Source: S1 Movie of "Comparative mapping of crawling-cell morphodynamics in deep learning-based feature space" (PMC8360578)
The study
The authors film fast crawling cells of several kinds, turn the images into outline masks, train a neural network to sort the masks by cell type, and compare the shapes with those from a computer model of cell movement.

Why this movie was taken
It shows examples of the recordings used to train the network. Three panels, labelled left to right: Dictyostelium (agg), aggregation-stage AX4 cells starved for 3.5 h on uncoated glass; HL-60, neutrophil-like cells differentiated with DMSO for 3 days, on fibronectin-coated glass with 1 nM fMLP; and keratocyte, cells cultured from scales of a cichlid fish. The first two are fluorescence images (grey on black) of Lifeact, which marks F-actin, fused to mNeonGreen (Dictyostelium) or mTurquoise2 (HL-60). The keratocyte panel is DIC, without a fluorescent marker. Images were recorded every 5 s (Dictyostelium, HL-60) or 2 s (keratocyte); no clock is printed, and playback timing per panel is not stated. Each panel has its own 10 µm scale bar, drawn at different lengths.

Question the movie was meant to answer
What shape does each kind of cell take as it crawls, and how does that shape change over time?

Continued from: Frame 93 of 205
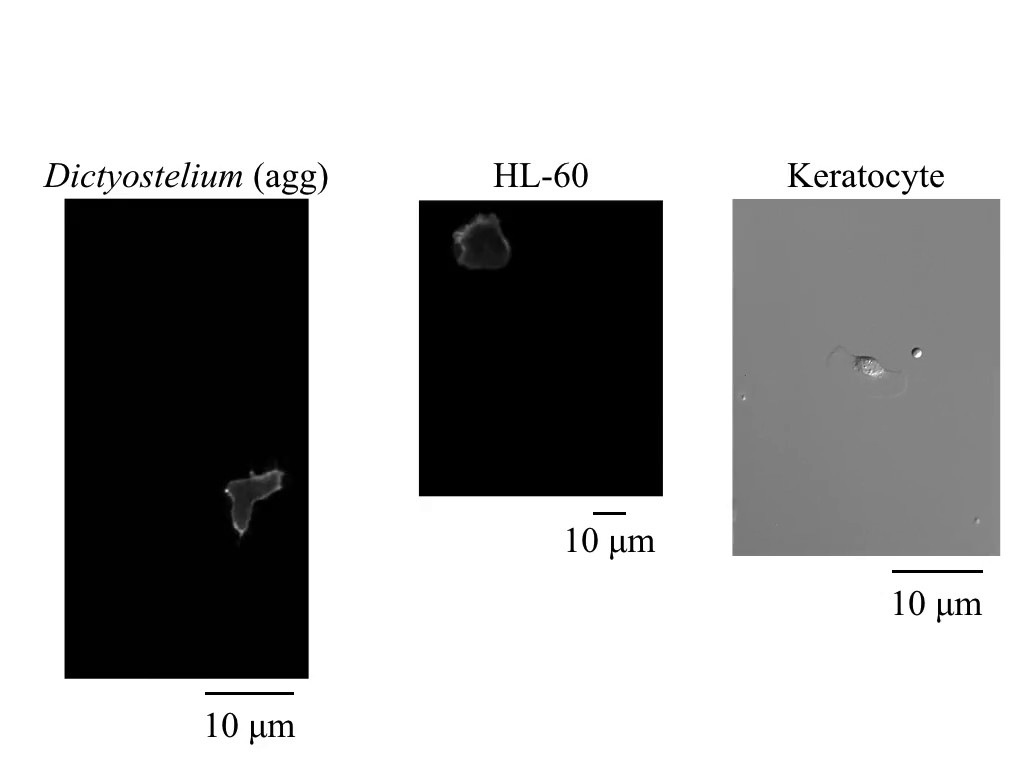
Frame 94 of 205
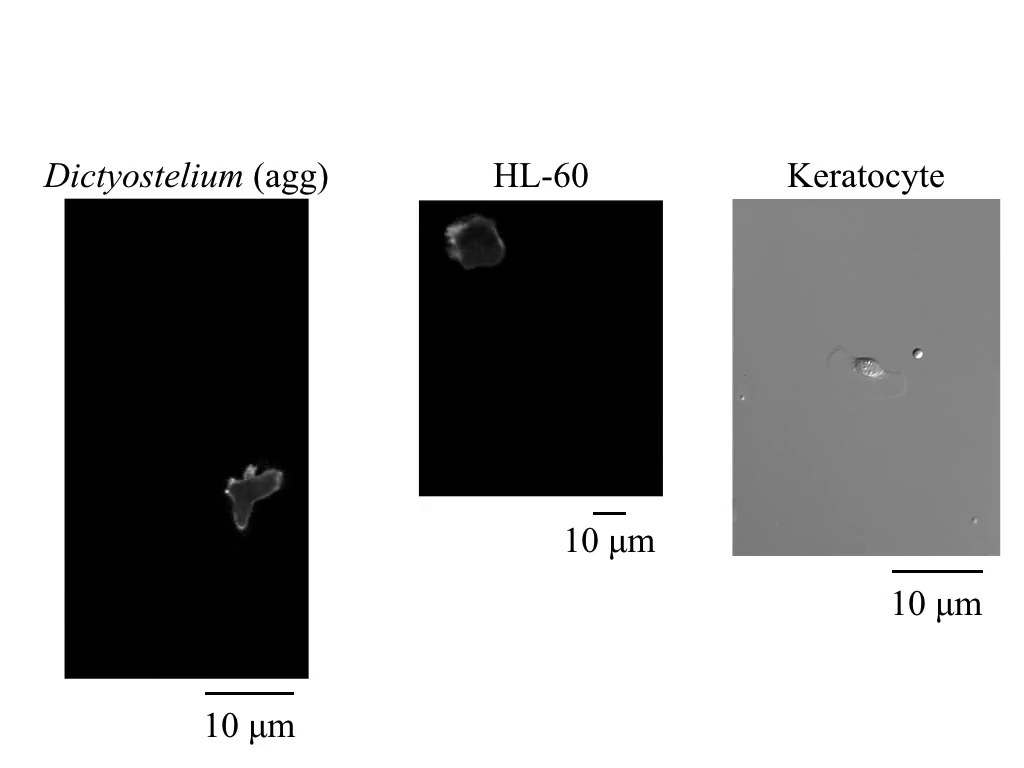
The Dictyostelium cell starts yet another front before using the one it just built. A small bump on the edge between the established arm and the bright-cornered end grows to nearly 2 µm and becomes one of the most F-actin-rich parts of the cell, and a smaller patch also brightens beside that corner. The arm does not extend, and its tip loses spikes and dims slightly, while the tapered end shortens by under 0.5 µm. Actin assembly has probably restarted away from the arm as its inhibition weakened, but one step cannot show whether the bump will last as a pseudopod or fold back as a ruffle.

The HL-60 cell commits further to its turn. F-actin brightens along the new leading flank, where the notch fills with ragged protrusion, while the former front becomes smoother and dimmer. The leading and opposite margins both move by about 2 µm, so the rear is already following the redirected front.

The keratocyte shows no change beyond drift.

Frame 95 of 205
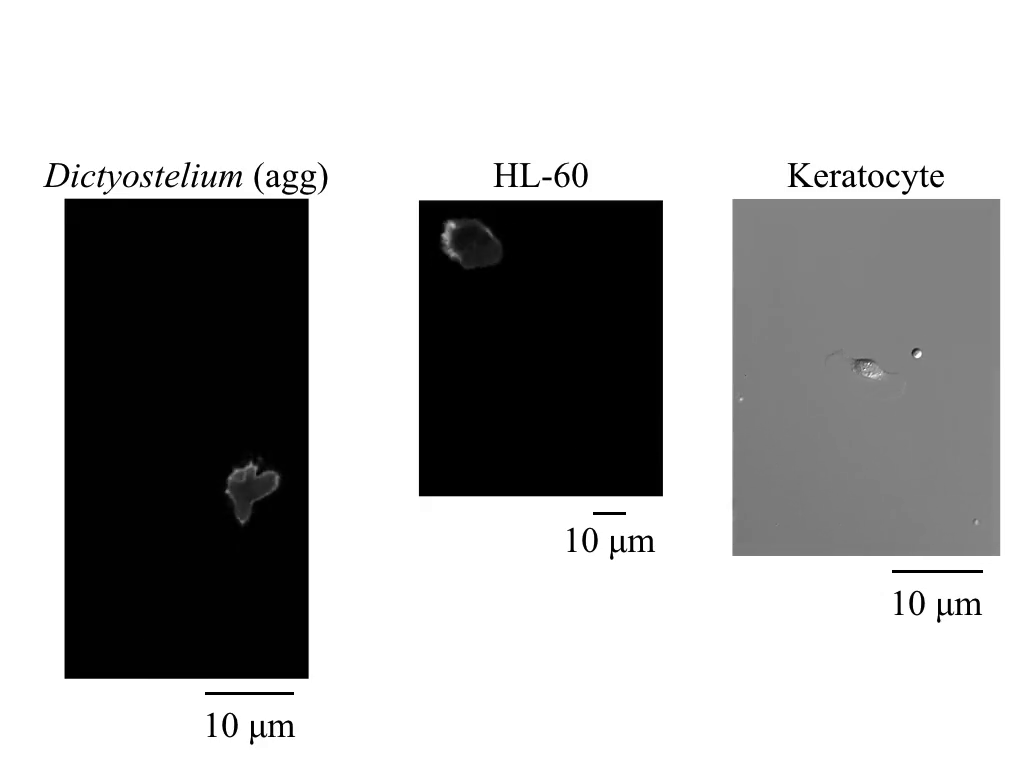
The Dictyostelium cell turns its new bump into a real front, supporting the pseudopod reading over a passing ruffle. The gap between the bump and the bright-cornered end fills, so the two join into one broad, spiky lobe whose edge moves out by about 0.5–1 µm. A loop of Lifeact remains inside it, probably the old cortex not yet disassembled, although a fold or cup of membrane could look the same. The rival arm's tip and the tapered end each pull back by about 0.5 µm, suggesting that material is moving into the new lobe. The arm built just before is now losing ground.

The HL-60 cell consolidates its turn. Its new leading flank carries a more continuous, F-actin-rich rim and advances by just over 1 µm, while the former front stays smooth and withdraws by about 1 µm. The opposite margin follows by a similar distance and dims, consistent with it becoming the rear.

The keratocyte again shows no change beyond drift.

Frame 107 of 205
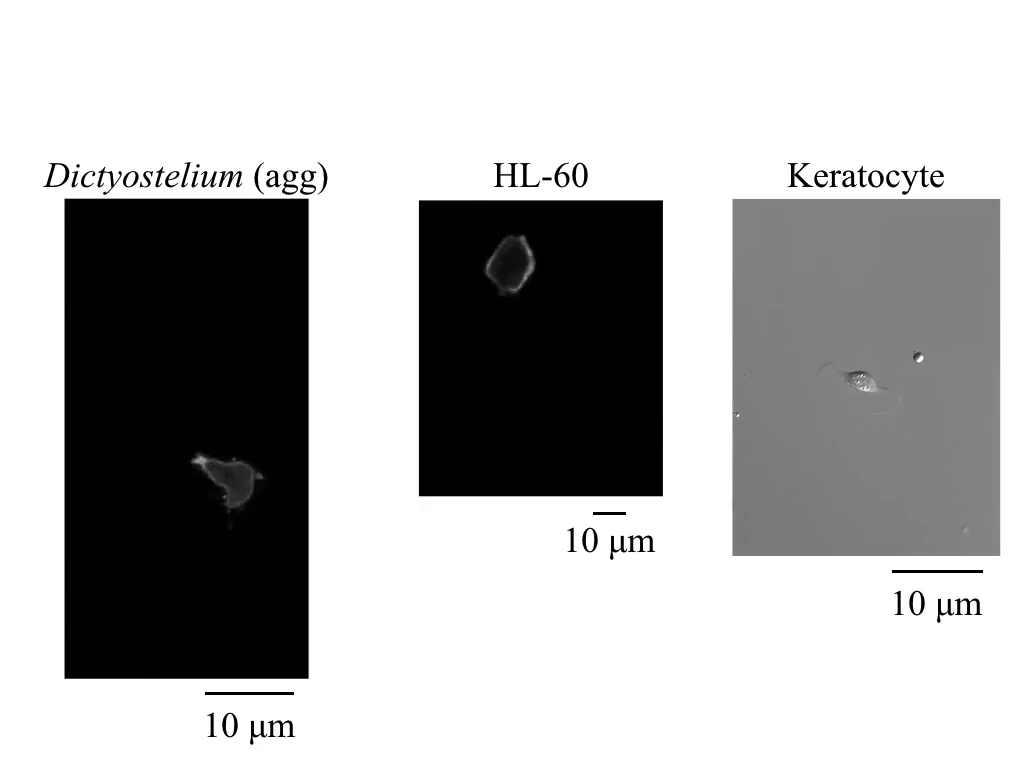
The HL-60 cell abandons its turn and reverses polarity, so the consolidation I described was short-lived. Its leading flank narrows to a bright F-actin focus, then collapses, leaving a dim, weakly polarised cortex with a small lobe on one side. Lifeact next brightens on the former rear, where a notched front spreads into a continuous rim, and the cell ends about 13 µm back the other way. The old front apparently had to shut down before its rival could grow, consistent with the two competing through inhibition or shared actin regulators.

The Dictyostelium cell's new lobe also fails to last. The lobe and the older arm merge, briefly enclosing a gap, and the cell becomes compact. Two projections then emerge from one flank; the upper extends roughly 3–4 µm into an F-actin-bright arm while the lower is absorbed. The tapered end withdraws, with faint remnants beyond it that may be retraction fibres.

The keratocyte keeps its shape and shifts about 7 µm, several times farther than the nearest particle, though some other debris drifts as far.

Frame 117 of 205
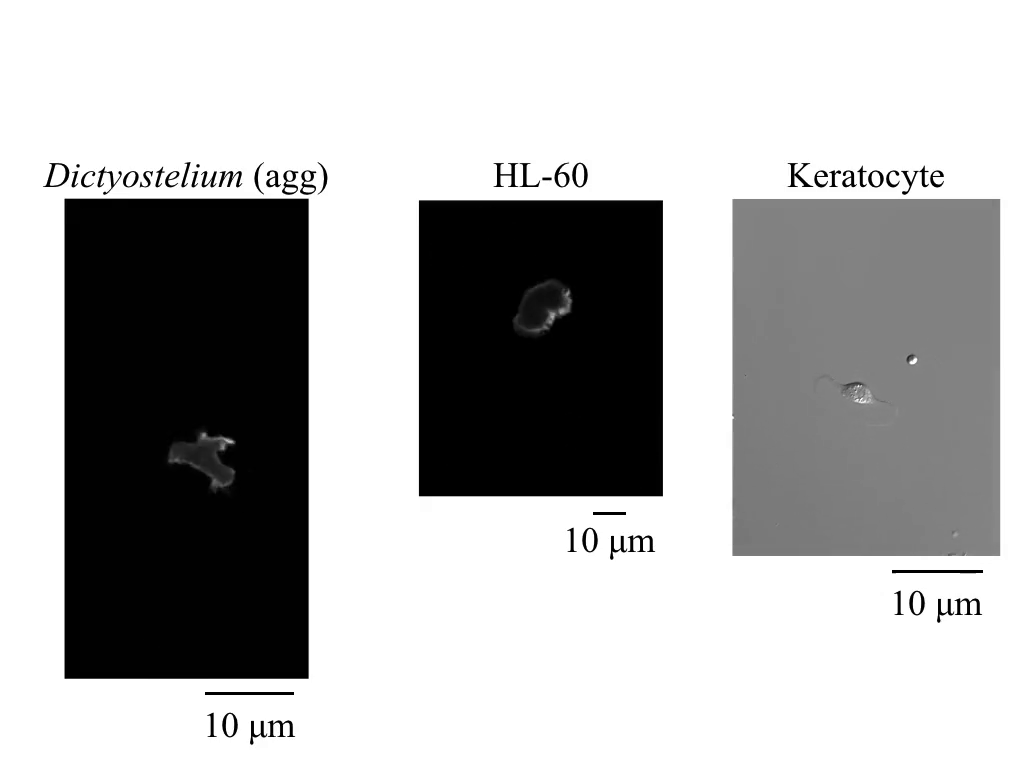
The Dictyostelium cell first commits to its bright arm, then reopens the contest. The arm draws the compact body into a narrow column about 12 µm long, its tip gaining roughly 4 µm as the lower projection disappears. A bright point at the rear stays nearly fixed during this stretch, suggesting an attachment. The front then stalls and becomes blunt, and a flank bump rapidly grows into a two-pronged, F-actin-bright projection bending back toward the rear, while the cell shortens to about 8 µm. Probably the attached rear released as weakening front inhibition let a new pseudopod form.

The HL-60 cell keeps its reversed polarity and travels about 16 µm. Its smooth rear keeps pace while the ragged rim spreads sideways and caves in between two lobes, so the cell again travels across its long axis. The notch probably marks locally stalled protrusion or a folded ruffle.

The keratocyte glides about 5 µm beyond debris drift, roughly perpendicular to its long axis, with its two lobes intact.

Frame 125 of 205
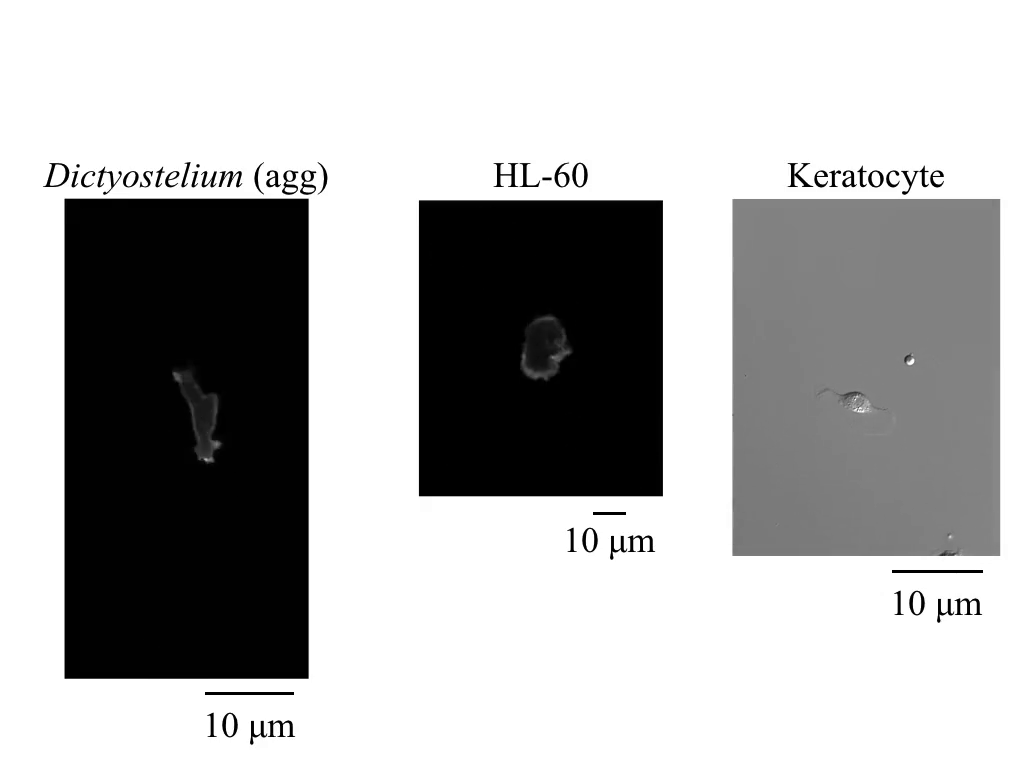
The Dictyostelium cell resolves its new contest by splitting one front and keeping only one branch. The two prongs diverge into separate arms. One thickens, carries a bright Lifeact tip and elongates, while its sister first lengthens too, then dims and shrinks to a stub near the base. The winning tip itself then forks, and one branch pushes on while the other is left as a shoulder. Both ends of the old body are drawn in, leaving a column about 11 µm long whose front has gained roughly 7 µm. Probably the winning arm took over actin assembly and received the cytoplasm of the others. The bright points at the new rear could be attachments or compacted cortex.

The HL-60 cell turns by letting one of its two lobes lead. That lobe narrows and brightens, then broadens again, while the other becomes smoother and dimmer. The cell moves about 12 µm along its long axis, so its crosswise travel was temporary. A ragged notch persists on the flank, and the rear keeps pace.

The keratocyte glides about 4 µm beyond most debris drift, both lobes retained.

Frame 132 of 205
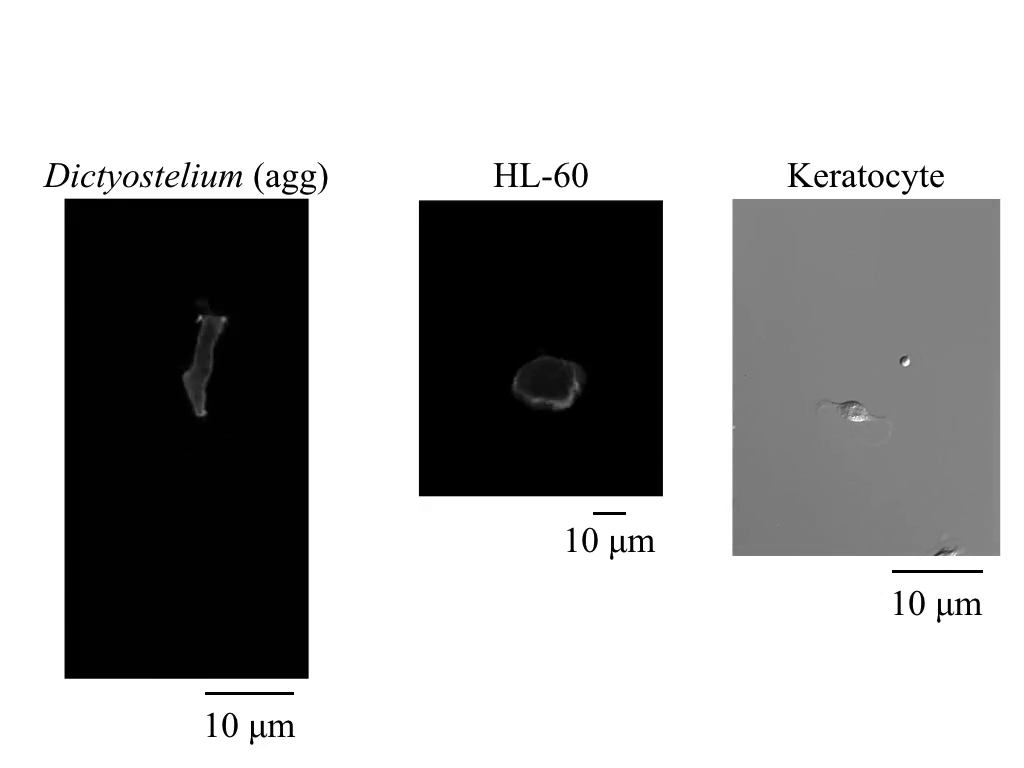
The Dictyostelium cell keeps travelling the same general way but replaces the front it travels with. After its rear stub is absorbed, the winning arm broadens. A narrow, F-actin-bright pseudopod then grows from one side of its tip, leaving the old tip behind as a rounded shoulder that shrinks to a bulge on the flank. The new front thickens into a column and flares into two bright corners. Front and rear each advance about 5–6 µm, so retraction keeps pace, probably as cytoplasm drains from the old tip. The flared end may be about to split again.

The HL-60 cell changes from elongated to wide. Its flank notch fills in and the F-actin-rich rim spreads around the leading side, widening the cell from about 15 to 22 µm. The rear briefly narrows to a cone with a faint knob behind it, then rounds up and advances about 12 µm against 9 µm at the front. The knob is carried forward about 6 µm with the rear before it fades, so any contact there slips rather than holds the cell back.

The keratocyte glides about 4 µm perpendicular to its long axis, distinct from most debris drift, with both lobes intact.

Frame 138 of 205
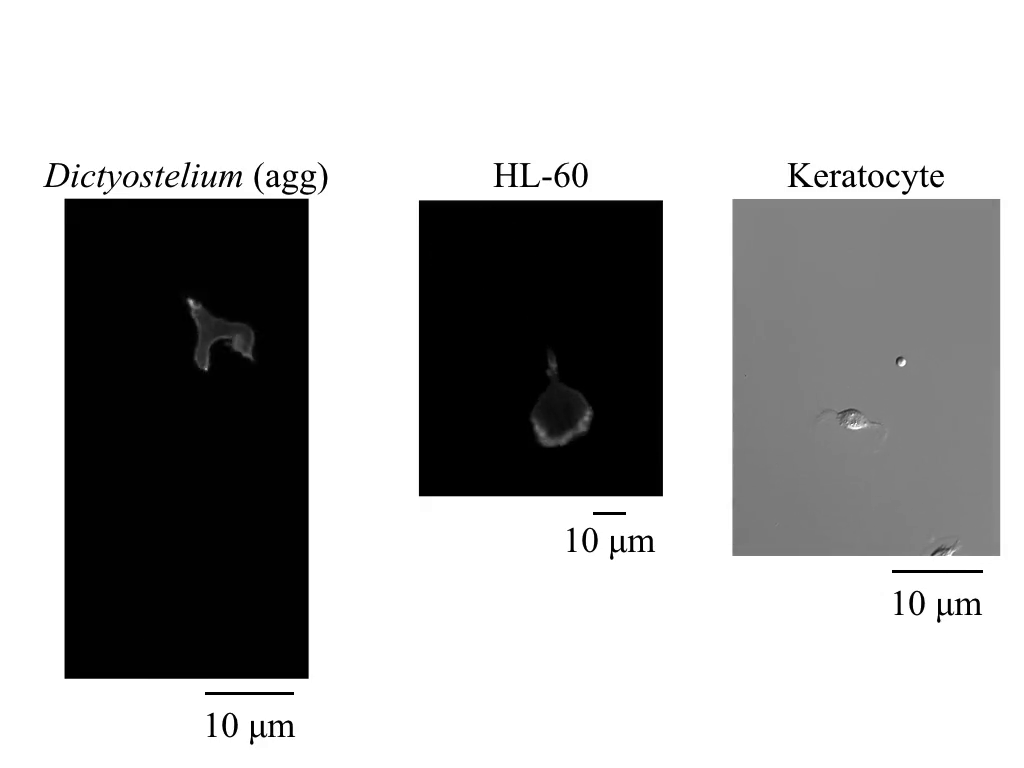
The HL-60 cell pulls away from a rear point that has stopped following, drawing out a tail like the one it lost earlier. Its ragged, F-actin-rich front advances about 11 µm and the body narrows from roughly 22 to 19 µm. A knob is again visible behind the rear; its outer end now advances only about 1 µm, swinging a few µm sideways, while it brightens and becomes the end of a thin stalk about 10 µm long. The knob seen earlier slid along with the rear, so this contact has probably only now taken hold. The Lifeact there may reflect actin left at an adhesion or cortex compacted by contraction.

The Dictyostelium cell splits its flared end as expected. One bright corner quickly sends out a sideways arm, which bends toward the rear, thickens and swells into a hooked, F-actin-rich lobe. The rear column shortens by about 5 µm, probably supplying cytoplasm. By the end, the other corner extends a bright-tipped projection, so the contest remains open.

The keratocyte keeps both lobes, gliding about 4 µm beyond debris drift.

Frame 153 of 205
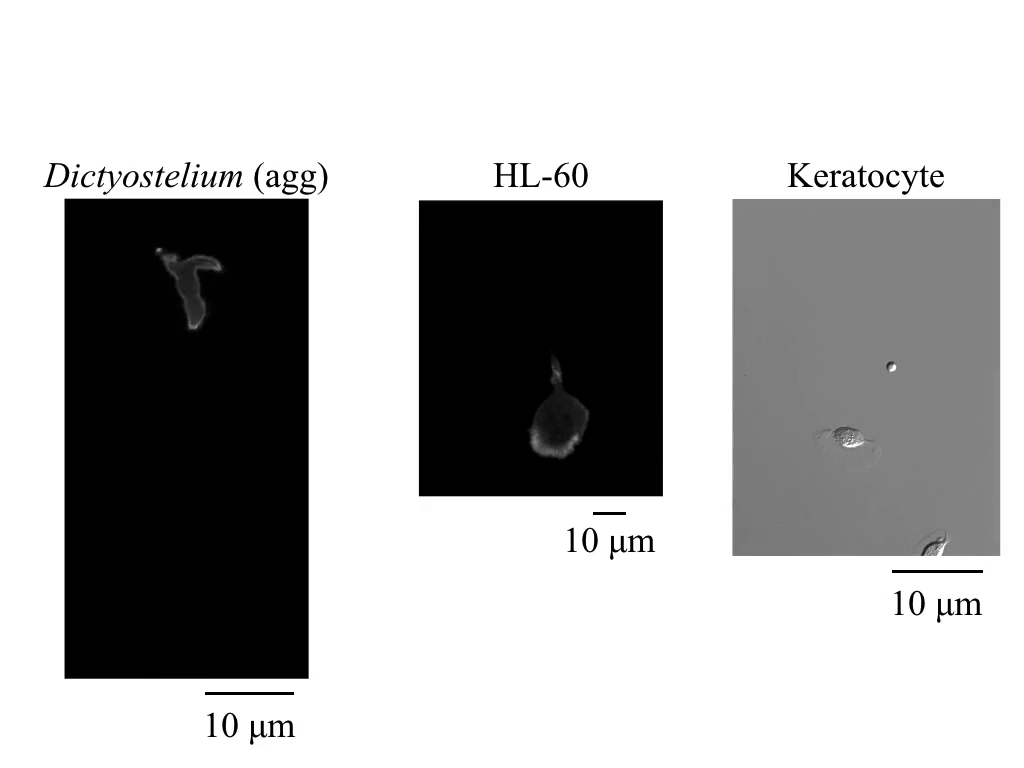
The Dictyostelium cell settles the split in favour of the late bright-tipped projection, so the hooked lobe, which had been ahead, loses. The projection first thickens into a blunt column and stalls while the hook tapers. Before the hook has gone, the cell tries a slender, F-actin-bright side arm; the hook then disappears, and the arm shrinks to a stub as the column extends again and flares into two corners. By the end, one corner has sent out a new curved arm about 4 µm long. Front and rear both advance roughly 5 µm. Repeated splitting and pruning of the front therefore give persistent travel with frequent turns, probably as cytoplasm from losing arms refills the winner.

The HL-60 cell advances about 3 µm at first, its tail still attached. From frame 140 it shows no change at all, even in its usually restless rim, which points to a held final image rather than arrested motility.

The keratocyte glides about 8 µm beyond debris drift, mainly perpendicular to its long axis, keeping both lobes. A neighbour at the edge of the field shows a thin, curved margin, probably another keratocyte's lamella.

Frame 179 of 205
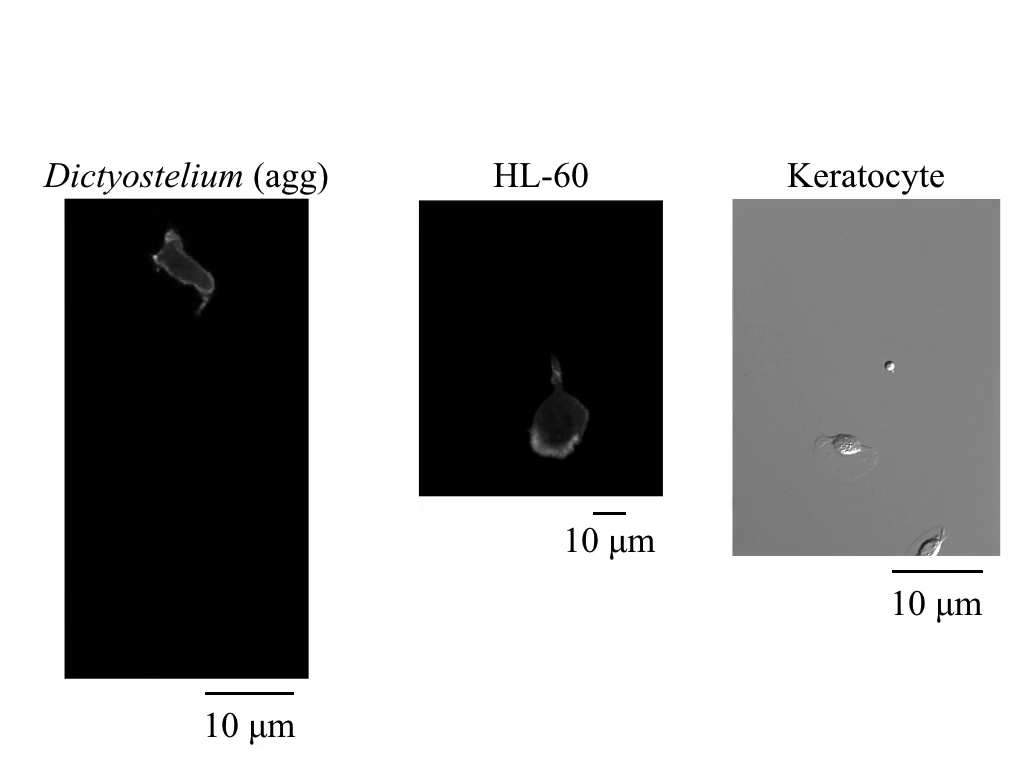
The Dictyostelium cell turns its two-cornered front into its new long axis, then keeps losing the fronts it builds. Both arms first thicken as the old column is drawn in by about 4 µm, probably supplying their cytoplasm, so the cell comes to lie crosswise. A bright point at the column's remnant then stays nearly fixed, consistent with a lingering attachment, while a slender, F-actin-bright arm extends about 5 µm from one side. That arm pulls back by roughly 3 µm, a ragged, branched projection appears beside it and disappears, and the bright point is lost. The cell ends as an oblique column with an F-actin-rich bump at one end and a thin strand about 3 µm long at the other. The strand reaches beyond the cell's recent edge, favouring new protrusion over a retraction fibre. Net travel is small, so the persistent travel I described earlier has lapsed.

The HL-60 image remains held.

The keratocyte glides about 3 µm roughly perpendicular to its long axis, then its panel stops changing from about frame 159, probably another held final image rather than an arrest. Just before, its lamella shows as a broad arc ahead of the body, suggesting that the two lobes belong to one continuous front; the image sharpens at the same moment, so this need not be a change of shape.

